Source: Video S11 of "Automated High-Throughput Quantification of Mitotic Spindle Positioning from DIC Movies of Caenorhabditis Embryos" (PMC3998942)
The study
The authors wrote an ImageJ macro, ACT, that follows the two centrosomes (spindle poles) of one-cell Caenorhabditis embryos in plain DIC movies, and compared it with tracking by hand. Their movies cover wild-type, mutant, RNAi-treated and transgenic embryos of C. elegans and related species.

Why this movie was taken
It is an input movie for the macro, with no tracking overlay. One embryo is shown in a single panel, anterior to the left. There is no fluorescent marker: contrast comes from DIC. The cytoplasm is full of refringent yolk granules, and structures without granules (nuclei, spindle, centrosomes) look smooth. The caption does not give species, strain or treatment. General methods: eggs on agarose pads, 100x objective, usually 23 °C, 0.129 µm per pixel, one image every 0.5 s; whether this file keeps that scale and rate is not stated, and many of its frames are repeats. The printed clock runs from 0 to 742 s. No scale bar.

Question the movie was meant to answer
Can the position of each centrosome be followed over time from DIC images alone, and in which parts of the movie?

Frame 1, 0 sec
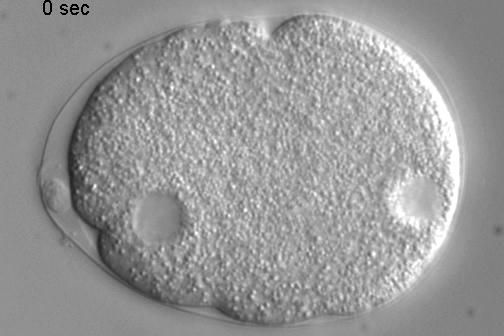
This is a one-cell Caenorhabditis zygote that has finished meiosis and is polarising before its first mitosis. The oocyte pronucleus lies toward the anterior, and the sperm pronucleus sits close to the posterior cortex. Both are smooth, round, granule-free areas in yolk-filled cytoplasm, so their envelopes are probably still intact. The small body in the gap between the anterior cortex and the eggshell is probably a polar body, which fits this assignment.

The cortex is contracting: clefts indent the surface near mid-length on both sides and closer to the anterior on one side. In C. elegans, the sperm-derived centrosomes trigger actomyosin flow toward the anterior, separating anterior from posterior PAR proteins. The clefts fit that phase, and the mid-length pair may be an early pseudocleavage furrow, though PAR domains are invisible here.

Normally, microtubules and dynein then bring the pronuclei together, the joined pair centres and rotates, and a spindle forms along the long axis. Stronger posterior cortical pulling shifts it off centre, giving a larger anterior and a smaller posterior daughter. The experiment asks when the two centrosomes driving this can be followed without labels. Neither is distinguishable yet; they are expected beside the sperm pronucleus.

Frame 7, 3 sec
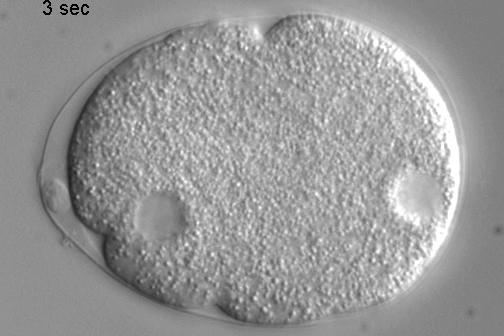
The actomyosin cortex is still contracting and remodelling, while the pronuclei have barely moved. One of the two mid-length clefts shifts slightly toward the anterior over these three seconds. The cleft near the oocyte pronucleus cuts a little deeper, and the opposite mid-length cleft stays almost in place. A shallow dent in the posterior half flattens out. An anterior shift with a smoothing posterior is what cortical flow away from the sperm centrosomes would produce. Local, uneven contraction could also move a single cleft, so this short interval supports the polarisation reading without proving it.

Both pronuclei remain smooth and round, with yolk excluded. Any displacement is too small to call migration, so the microtubule- and dynein-driven approach is not yet evident. Neither centrosome can be picked out, probably because the asters beside the sperm pronucleus are still too small to clear a visible area of granules.

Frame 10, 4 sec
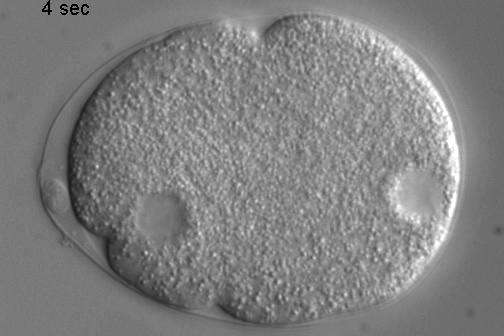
The cortex keeps contracting unevenly, and the pronuclei essentially stay put. The cleft beside the oocyte pronucleus moves slightly inward and away from the anterior pole, drawing the bulge just behind it a little off the eggshell. The mid-length cleft on the opposite side creeps further toward the anterior, while its partner hardly moves. Neighbouring clefts shifting in different directions suggests that local actomyosin contractions are superimposed on any overall anterior flow, so a single cleft is a poor gauge of that flow.

The bulge contains a smooth, granule-poor zone under its surface. It is probably actin-rich cortical cytoplasm, or cytoplasm from which local contraction has displaced yolk; without a marker these can't be told apart. Nearby yolk granules rearrange slightly, whereas those farther from the cleft hold their pattern, so the deformation is local. Both pronuclei remain round and smooth, and no centrosome is yet identifiable.

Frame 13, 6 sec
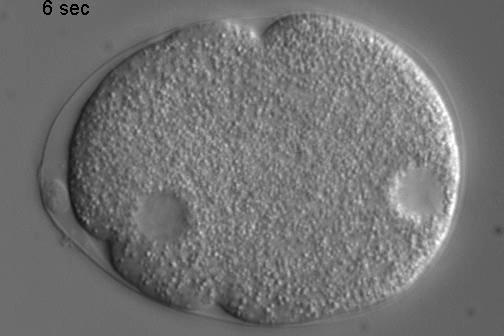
The anterior cortex keeps contracting locally, while the pronuclei hold their places. The cleft beside the oocyte pronucleus continues the movement seen in the last interval. Its posterior lip draws a little further inward and away from the anterior pole, widening the gap between the bulge and the eggshell. Persistence in the same direction favours sustained actomyosin tension in this patch over a brief twitch. The granule-poor zone under the bulge remains, but its boundary with the yolk shifts as nearby granules rearrange, so the underlying cytoplasm is probably being dragged or squeezed along with the cortex.

The two mid-length clefts change little, and the one that had been creeping toward the anterior shows no clear further advance. That fits uneven, pulsed contraction better than steady translation of the whole cortex. Both pronuclei remain round and smooth, with no convincing migration, and no granule-free centrosome area is distinguishable beside the sperm pronucleus.

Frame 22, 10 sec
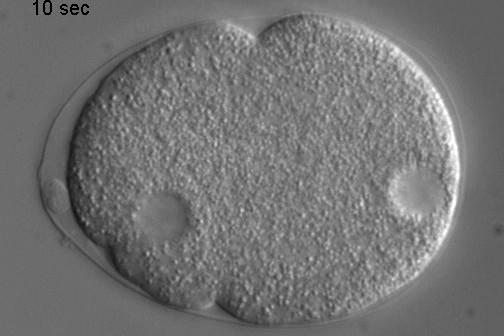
The cortex is redistributing its contractions: the patch beside the oocyte pronucleus lets go while the mid-length clefts stay engaged. The anterior cleft becomes shallower and its posterior lip less hooked, so the sustained tension I favoured there now looks more like a pulse lasting several seconds. Local actomyosin has probably relaxed or partly disassembled, letting cytoplasm refill the indentation.

Both mid-length clefts edge slightly toward the anterior. One opens as its anterior shoulder flattens, while its partner sharpens against the bulge in front of it. Their shared direction, with the posterior cortex still smooth, modestly supports anterior cortical flow and an early pseudocleavage furrow, although the shifts are small.

The pronuclei stay apart and round, with no convincing approach. The sperm pronucleus fades briefly only because the focus changes; the oocyte pronucleus remains visible, so the two probably lie at different depths. No centrosome can yet be identified.

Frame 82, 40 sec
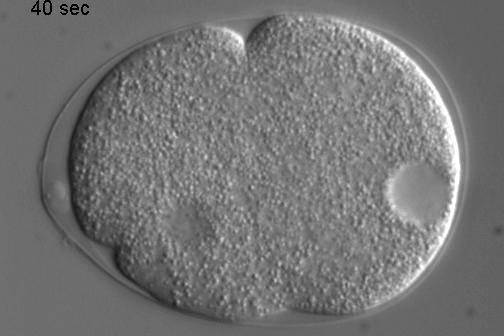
The oocyte pronucleus is now moving: it shifts about half its own diameter toward the posterior, with its largest step around 15–21 s as the adjacent anterior cleft relaxes. In C. elegans, anterior cortical flow drives a posterior return flow through the cytoplasm, which probably carries it. Early microtubule capture can't be excluded. From about 25 s its outline blurs and shrinks while that of the sperm pronucleus, which stays at the posterior cortex, widens. Opposite changes in two nuclei lying at different depths point to a slow drift of focus, so neither shows a change in nuclear size or depth.

The cortex meanwhile cycles through contractions. The anterior cleft nearly flattens, then re-forms deeply from about 30 s, as expected for pulsed actomyosin. One mid-length cleft deepens and advances anteriorly, strengthening the pseudocleavage reading. Its partner fades, and a shallower dent appears well behind it by 36 s, so I was too quick to suggest the original pair was one early furrow. No centrosome is distinguishable yet.

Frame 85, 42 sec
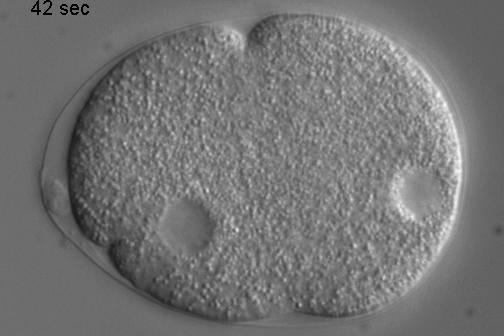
The zygote is still polarising, and neither pronucleus makes a measurable move in these two seconds. The focal plane has shifted: the oocyte pronucleus is now smooth and sharply bounded almost where its blurred outline lay, while the sperm pronucleus shows a smaller cross-section at the same posterior site. A nucleus could not shrink that fast, so this plane probably cuts it away from its equator, and the two pronuclei lie at different depths. Their apparent sizes therefore can't be compared between planes, and real growth has to be judged over longer times.

The deep mid-length cleft, the opposing shallow dent and the anterior cleft all persist, consistent with continued actomyosin tension, but small differences in their shape can't be separated from the new depth. A faint granule-poor streak lies between the sperm pronucleus and posterior cortex, where centrosomes are expected, but it is too indistinct to identify as one.

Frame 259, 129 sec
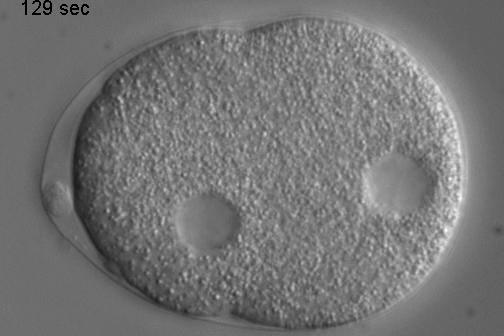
Both pronuclei are enlarging and have begun to close the distance between them. The sperm pronucleus becomes clearly wider from 57 s onward and drifts off the posterior cortex, mostly after about 85 s, leaving a broader yolk-filled band behind it. The oocyte pronucleus hardly advances until about 100 s, then shifts posteriorly. Focus contributes to the size change, but the sustained widening favours real growth, probably by nuclear import and chromatin decondensation. Sperm asters pushing or pulling through the cytoplasm could move the sperm pronucleus; cytoplasmic flow or early dynein-based capture could carry the oocyte pronucleus.

Anterior and mid-length cortex still ruffles in pulses while the posterior stays smooth, consistent with anteriorly enriched actomyosin. The main mid-length cleft nearly flattens, deepens again around 85–114 s, then relaxes, recurring at almost the same site; its earlier "advance" was therefore not sustained. By 129 s the sperm pronucleus looks slightly angular, perhaps from aster forces, but no centrosome is identifiable.

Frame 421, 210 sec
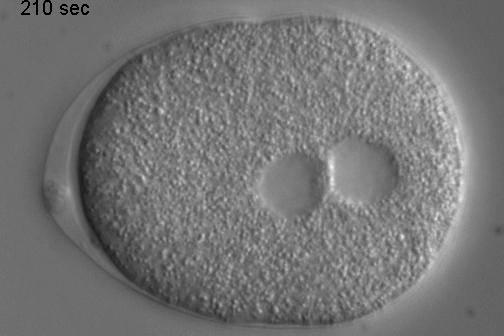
The pronuclei complete their migration and meet in the posterior half, about two-thirds of the way along the zygote. The oocyte pronucleus does most of the travelling, about one and a half diameters, while the sperm pronucleus moves just over half a diameter anteriorly. The oocyte pronucleus first advances slowly, at roughly 0.1 µm/s, and has covered nearly half its path by 169 s. It then takes over a third of the path by 183 s, at two to three times that speed, and slows as the gap closes. In C. elegans, such a late surge comes when sperm-aster microtubules reach the oocyte pronucleus and dynein on its envelope walks toward the centrosomes. Its outline, drawn out toward the sperm pronucleus around 169–183 s, fits that pull and favours capture over flow for this phase.

By 210 s only a thin band separates the two smooth, apparently intact nuclei. The main mid-length cleft deepens at 142–156 s, then nearly vanishes as the anterior cortex smooths, consistent with pseudocleavage regression and waning cortical contractility. The centrosomes should flank the junction, but neither is clearly distinguishable.

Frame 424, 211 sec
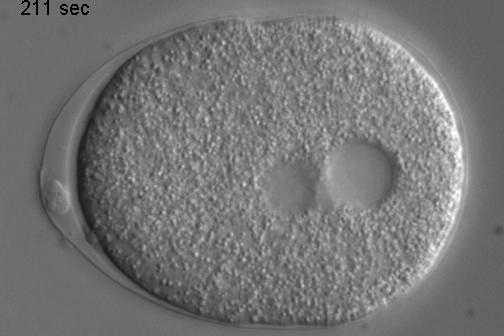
The pronuclei hold their positions at the meeting site, and one second is too short for a real change in their size or spacing. The focal plane has shifted: the sperm pronucleus is now crisp and round, while the oocyte pronucleus is fainter with a smaller cross-section. Their centres therefore probably still lie at different depths, so the wider gap seen here is not separation, and the thin band at 210 s was a view nearer their closest approach.

A small granule-poor patch now shows on one side of the junction. Sperm centrosomes are expected there, with their dense microtubules excluding yolk, so this is a candidate, but the out-of-focus edge of a pronucleus could look the same. No second patch is clear opposite it. Both nuclei stay smooth-edged, with no sign of envelope breakdown, and the shallow mid-length notch persists on an otherwise quiet cortex.

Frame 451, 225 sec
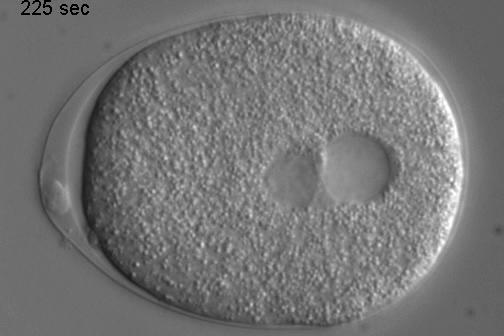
The pronuclei settle against each other as their meeting finishes. The sperm pronucleus edges anteriorly while the oocyte pronucleus holds nearly still, leaving only a narrow, partly yolk-filled seam between their facing edges. Aster microtubules with envelope-bound dynein probably hold them together. Both stay smooth and intact, and although the pair shifts slightly sideways, it has not yet clearly centred or rotated. Their unequal sizes may still partly reflect different depths.

The remaining mid-length notch fades by about 220 s, completing pseudocleavage regression in this plane. Meanwhile, the anterior cortex flattens and draws back from the eggshell, widening the gap there. I called the cortex quiet too soon: anterior actomyosin may still be under tension, or cytoplasm may be flowing into the space the relaxing notch releases.

The granule-poor patch on one side of the junction persists, strengthening the centrosome candidate somewhat. However, the wedge between two round nuclei could also exclude yolk, and no matching patch is clear on the opposite side.

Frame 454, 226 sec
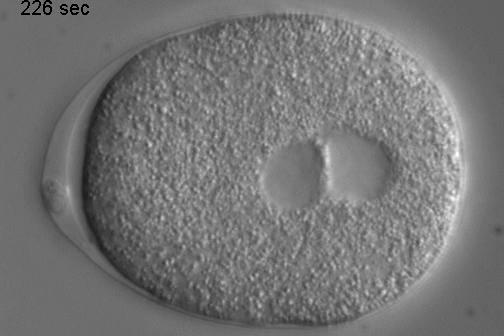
The pronuclei stay pressed together at the meeting site, and one second brings no measurable migration, centring or rotation. The yolk pattern changes throughout the cell at once, and the polar body looks different too, so the focal plane has shifted. The oocyte pronucleus is now sharply bounded and nearly as large as the sperm pronucleus, so their unequal sizes at 225 s were mostly a matter of depth.

This plane probably cuts closer to their shared contact. The facing sides look flattened along a narrow, nearly straight seam, as expected if aster microtubules and envelope-bound dynein hold two intact nuclei together. Neither envelope shows breakdown.

The granule-poor patch beside the junction is no longer distinct here, so it could be a centrosome at another depth or just a blurred nuclear edge. A smooth corner of the sperm pronucleus on the opposite side is equally ambiguous, leaving no centrosome securely identifiable.

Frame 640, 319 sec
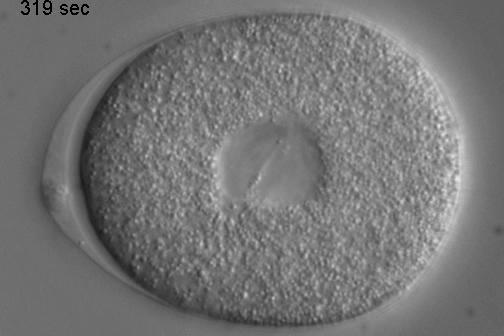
The joined pronuclei centre and rotate, carried by the two asters that will organise the spindle. The pair stays put until about 241 s, then moves at about 0.1 µm/s from nearly two-thirds of the way along the zygote to mid-length. It reaches mid-length only at about 315–319 s and is still moving anteriorly. In C. elegans, dynein pulling on aster microtubules from the cytoplasm and cortex drives this step. The seam starts roughly crosswise, begins to tilt visibly by 288 s and has turned a little over 30° by 319 s. Because the centrosomes normally sit at its two ends, their axis is probably turning toward the long axis, though alignment is incomplete.

Yolk clears from the seam as the pronuclei press together and the pair shortens. By 319 s the seam is faint and broken, with a few grains along it. Envelope breakdown may be starting, although a tilted seam or a change in focus would also blur it. A smooth cap at the seam's more posterior end is the best centrosome candidate so far; its partner remains uncertain.

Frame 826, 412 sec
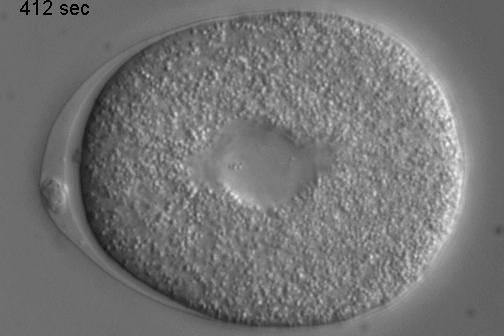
The centrosome pair completes most of its rotation onto the long axis, and the joined pronuclei begin to give way to a spindle. Smooth caps show at two opposite ends of the nuclear area by about 334 s, their axis some 30° off the long axis. By 372–379 s both are clear, one anterior and one posterior, on an axis within about 10°, so most of the turn comes before then. They emerge where the seam's ends pointed, so they are very probably the two centrosomes, whose dense microtubules exclude yolk. This is the first time both can be placed. The seam itself is a poorer guide: its angle varies with the focal plane, and it still lies near 45° when the caps are closer to the axis.

The pair keeps moving past mid-length, another 6% or so of cell length anteriorly by 350–366 s. It stays there until about 395 s, then returns close to mid-length by 412 s. Changing dynein pulls on the two asters could cause this.

The seam fragments after 366 s and is gone by 412 s, leaving a few grains that could be membrane remnants, trapped yolk or condensed chromosomes. The outer edge softens near the caps but stays sharp elsewhere, consistent with envelope breakdown that is under way but incomplete.

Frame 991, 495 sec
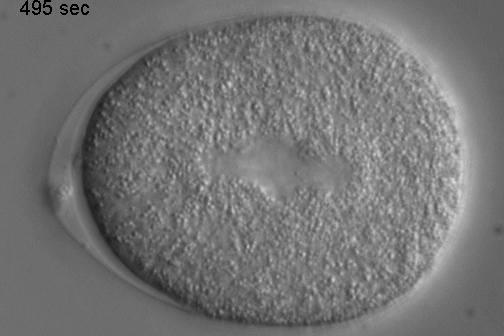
The joined pronuclei are giving way to a mitotic spindle lying almost on the long axis. At comparable focus, the nuclear area narrows by about a quarter between 412 and 481 s. Its rounded edge merges with the two polar caps, and yolk closes in on its sides. This supports advancing envelope breakdown, with nucleoplasm mixing into the cytoplasm while microtubules enter from both poles.

The caps become broad lobes at the ends of a lemon-shaped clear zone. Around them, yolk lines up in radiating rows, clearest from about 454 s, as expected if growing astral microtubules order the granules. Both centrosomes can still be located, but not as sharp points.

The poles separate little, so anaphase is not evident. The whole spindle drifts posteriorly by about 3–4% of cell length, consistent with stronger posterior cortical pulling, though this is modest.

The grains seen at 412 s stay off the midplane: a cluster lies beside the anterior lobe until about 480 s, and one or two single grains lie toward the posterior lobe. Chromosomes congressing to a plate should gather midway between the poles, so membrane remnants or trapped granules now seem likelier than aligned chromosomes.

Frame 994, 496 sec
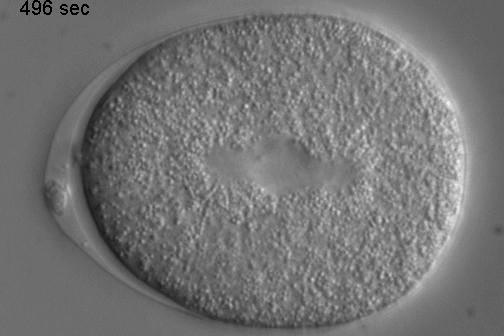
The spindle region keeps its place and orientation, and one second is too short for real lengthening or drift. The focal plane has shifted, since yolk rearranges throughout the cell and the polar body sharpens, so the slightly longer, smoother clear zone is not evidence of anaphase.

This plane gives a clearer view of the mitotic layout: a wide central area, the former nuclear space, sits between two narrower granule-free lobes around the centrosomes, set off by slight waists. Because the centre still stands apart, nucleoplasm and cytoplasm have mixed less fully than the smooth lemon shape at 495 s suggested. No chromosome plate can be seen.

A fine line now runs inward from the posterior cortex, roughly toward the posterior centrosome. In C. elegans, cortical force generators pulling on astral microtubules can draw out thin membrane invaginations, so this may be one, but a chance row of granules or an eggshell or membrane fold at this depth could look alike.

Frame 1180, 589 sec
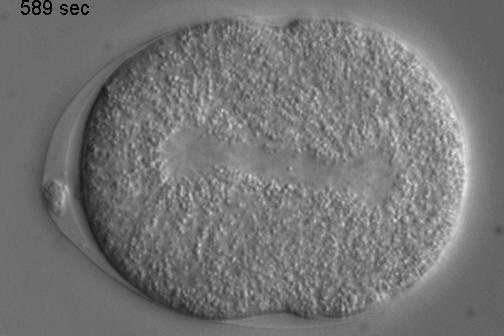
The spindle elongates through anaphase and the zygote begins to cleave. The clear zone holds its length until about 511 s, then stretches from about 42% to 60% of cell length, mostly by 574 s. Chromosomes aren't resolved, but this lengthening points to pole separation, driven in C. elegans mainly by cortical dynein pulling on astral microtubules. The narrow bridge between the polar lobes is probably the spindle midzone.

From about 543 s the spindle rocks. After a first weak swing, its tilt reverses at about 571 s and again at about 585 s, reaching roughly 10° either way as the poles swing oppositely. Half-swings of about 12–14 s imply a period near 25 s. This fits competing cortical pulls.

The anterior pole leads at first, moving about 5 µm by 578 s against 3–4 µm for the posterior pole. The posterior pole then catches up, so by 589 s both have moved about the same distance. The spindle's midpoint stays within about 2% of cell length of the middle and ends slightly posterior, much as before anaphase.

Paired indentations appear by 574 s and deepen by 589 s, only slightly posterior of mid-length. Their timing marks a cytokinetic furrow, presumably RhoA-driven actomyosin.

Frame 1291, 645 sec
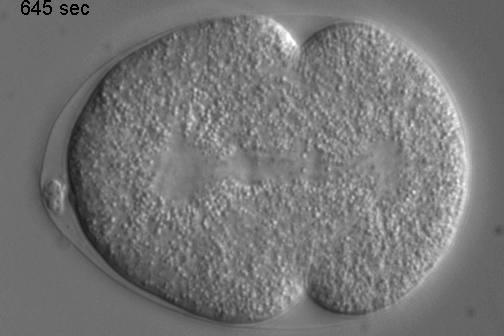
The zygote is cleaving in earnest while spindle rocking dies down. The tilt reverses about every 12–14 s, so the poles lie on opposite sides at 600, 617 and 629 s, then it settles within about 5° of the long axis by 636–645 s. Opposing cortical pulls on astral microtubules are probably weakening as mitotic exit begins. The poles gain about 2–3 µm more, nearly all by 607 s and mostly through the posterior pole; after that anaphase elongation is essentially over. The posterior centrosome region is already about twice as long across the axis as along it.

A clear bridge, presumably midzone microtubules, still crosses the division plane. By about 637 s a thin transverse band marks each end of it. These are probably the two separated chromosome sets starting to rebuild nuclei.

The shallow indentations become sharp clefts on both sides, closing about a quarter of the cell's width, as expected for an actomyosin ring. The furrow also shifts posteriorly, from about 53% to 58% of cell length from the anterior end, so a clearly larger anterior cell is now likely. Part of this change comes from the anterior end bulging back into the gap beneath the eggshell from about 605 s, probably because constriction pushes cytoplasm toward a softening anterior cortex.

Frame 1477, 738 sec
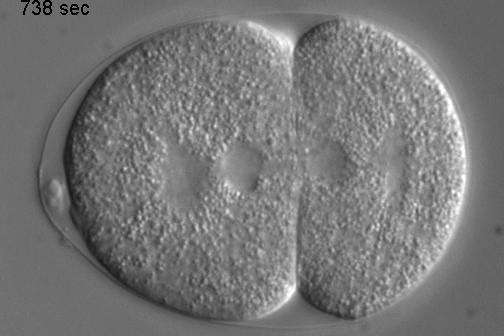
The zygote becomes two cells as mitotic exit rebuilds a nucleus in each. The furrow closes asymmetrically: one side's boundary nears the midzone by 691–706 s while the opposite side lags. By 738 s the partition reaches in from both sides to the granules left between the nuclei. It settles at about 57% of cell length, so the anterior cell is the larger. Final abscission can't be judged.

The transverse bands at the ends of the midzone bridge thicken into lens shapes by about 675 s and enlarge into rounded, bounded nuclei, probably through envelope reassembly, nuclear import and chromatin decondensation. Yolk lines up along the bridge, then fills much of it, as expected if midzone microtubules are compacting or disassembling.

The centrosome regions lie on the polar side of each nucleus, barely farther apart. The posterior one becomes a transverse disc, about twice as tall as wide, while the anterior one stretches less. In C. elegans, posterior centrosome material deforms mainly along the embryo's short axis at mitotic exit, and GPR-1/2-dependent cortical pulling drives much of its expansion (PMC5829501). Both remain locatable, but only as broad areas beside equally smooth nuclei.

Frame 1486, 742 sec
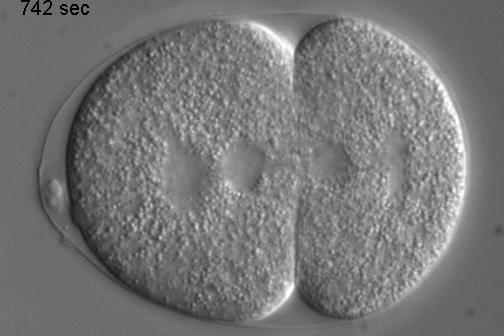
The two daughters are finishing mitotic exit, and four seconds bring no measurable growth of the nuclei or movement of the centrosome regions. Granules shift in texture across both cells and the nuclear edges soften together, which points to a slight change of focus.

In this plane the partition stays sharp near both outer surfaces but breaks up between the nuclei, where a short granule-poor streak reaches it from the anterior side. The streak is probably a remnant of the midzone bridge: the centre may not yet be sealed, or the membrane may simply tilt out of focus there.

The posterior centrosome region keeps its flattened, transverse shape, and the anterior one stays broader, consistent with different cortical pulling on the two. Both centrosomes can thus be placed from about 375 s to the end, but only as areas. They are glimpsed together at 334 s, and before that the candidates near the pronuclei stayed ambiguous.

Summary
A one-cell Caenorhabditis zygote uses cortical contraction and microtubule-based pulling to bring the parental genomes together and divide unequally. From 0 to about 200 s, its anterior and mid-length cortex ruffled in pulses while the posterior stayed smooth, as expected during actomyosin-driven polarisation. The pronuclei enlarged, and the oocyte pronucleus advanced slowly, then surged toward the sperm pronucleus at 169–183 s, meeting it by 210–225 s. From about 241 s the joined pair moved anteriorly, passing mid-length near 319 s, and its axis turned to within about 10° of the long axis by about 375 s, consistent with dynein pulling on the asters. The seam disappeared by 412 s, and a spindle replaced the nuclei by about 495 s. The spindle elongated from about 511 s, mostly by 574 s and almost completely by 607 s. It rocked from about 543 to 636 s with a period near 25 s, as expected from competing cortical pulls. A furrow appeared by 574 s. Chromosome-like bands marked the ends of the midzone by 637 s and grew into daughter nuclei. The partition settled at about 57% of cell length, giving a larger anterior cell; final sealing is not shown. PAR proteins, motors and microtubules were inferred, not seen.

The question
Partly. Neither centrosome could be identified before pronuclear meeting. From 211 to 319 s, patches beside the junction (225 s) were only candidates, because nuclear edges exclude yolk too. Both were glimpsed at 334 s. From about 375 s they could be placed at the ends of the nuclear area, then of the spindle (495 s), and their opposite swings could be followed through rocking (543–636 s). As daughter nuclei re-form they become equally smooth neighbours, yet both centrosome regions remain distinguishable at 742 s. They appear as yolk-free areas, not points, so their centres are approximate. Without an overlay or a centrosome marker, this movie alone cannot show tracking accuracy. The paper's companion output, Video S12, starts near 460 s on this clock and is captioned as failing early in mitosis, then recovering: its posterior mark first sits inside the former nuclear area, although both lobes can already be seen by eye.

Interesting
1. The anterior cortex drew back from the eggshell by about 1 µm between 200 and 222 s, stayed back at 495 s, and refilled the gap during cleavage from about 605 s. Pseudocleavage regression may redistribute cytoplasm, or anterior tension may persist. The shape change is certain; the cause isn't. Image labelled myosin, ablate anterior cortex, or use nop-1 mutants, which lack pseudocleavage (PMC9799973).

2. The furrow began near 53% of cell length, reached 58% and ended near 57%. The anterior pole led anaphase elongation until about 578 s, then the posterior pole caught up by 589 s and moved further by 607 s. Late posterior spindle movement or unequal cortical flow could shift the furrow; anterior bulging explains part of the change. Confidence is moderate. Track labelled poles, midzone and myosin relative to the eggshell.

3. At 742 s the posterior centrosome region is a narrow transverse disc, about 2.6 times taller than wide, whereas the anterior one is about 1.5 times. The posterior region was already stretched at 601–646 s. Stronger posterior pulling could flatten it, but focus may contribute. Confidence in the shape difference is fairly high, in its cause moderate. Compare labelled centrosomes in z-stacks, with and without GPR-1/2 depletion.

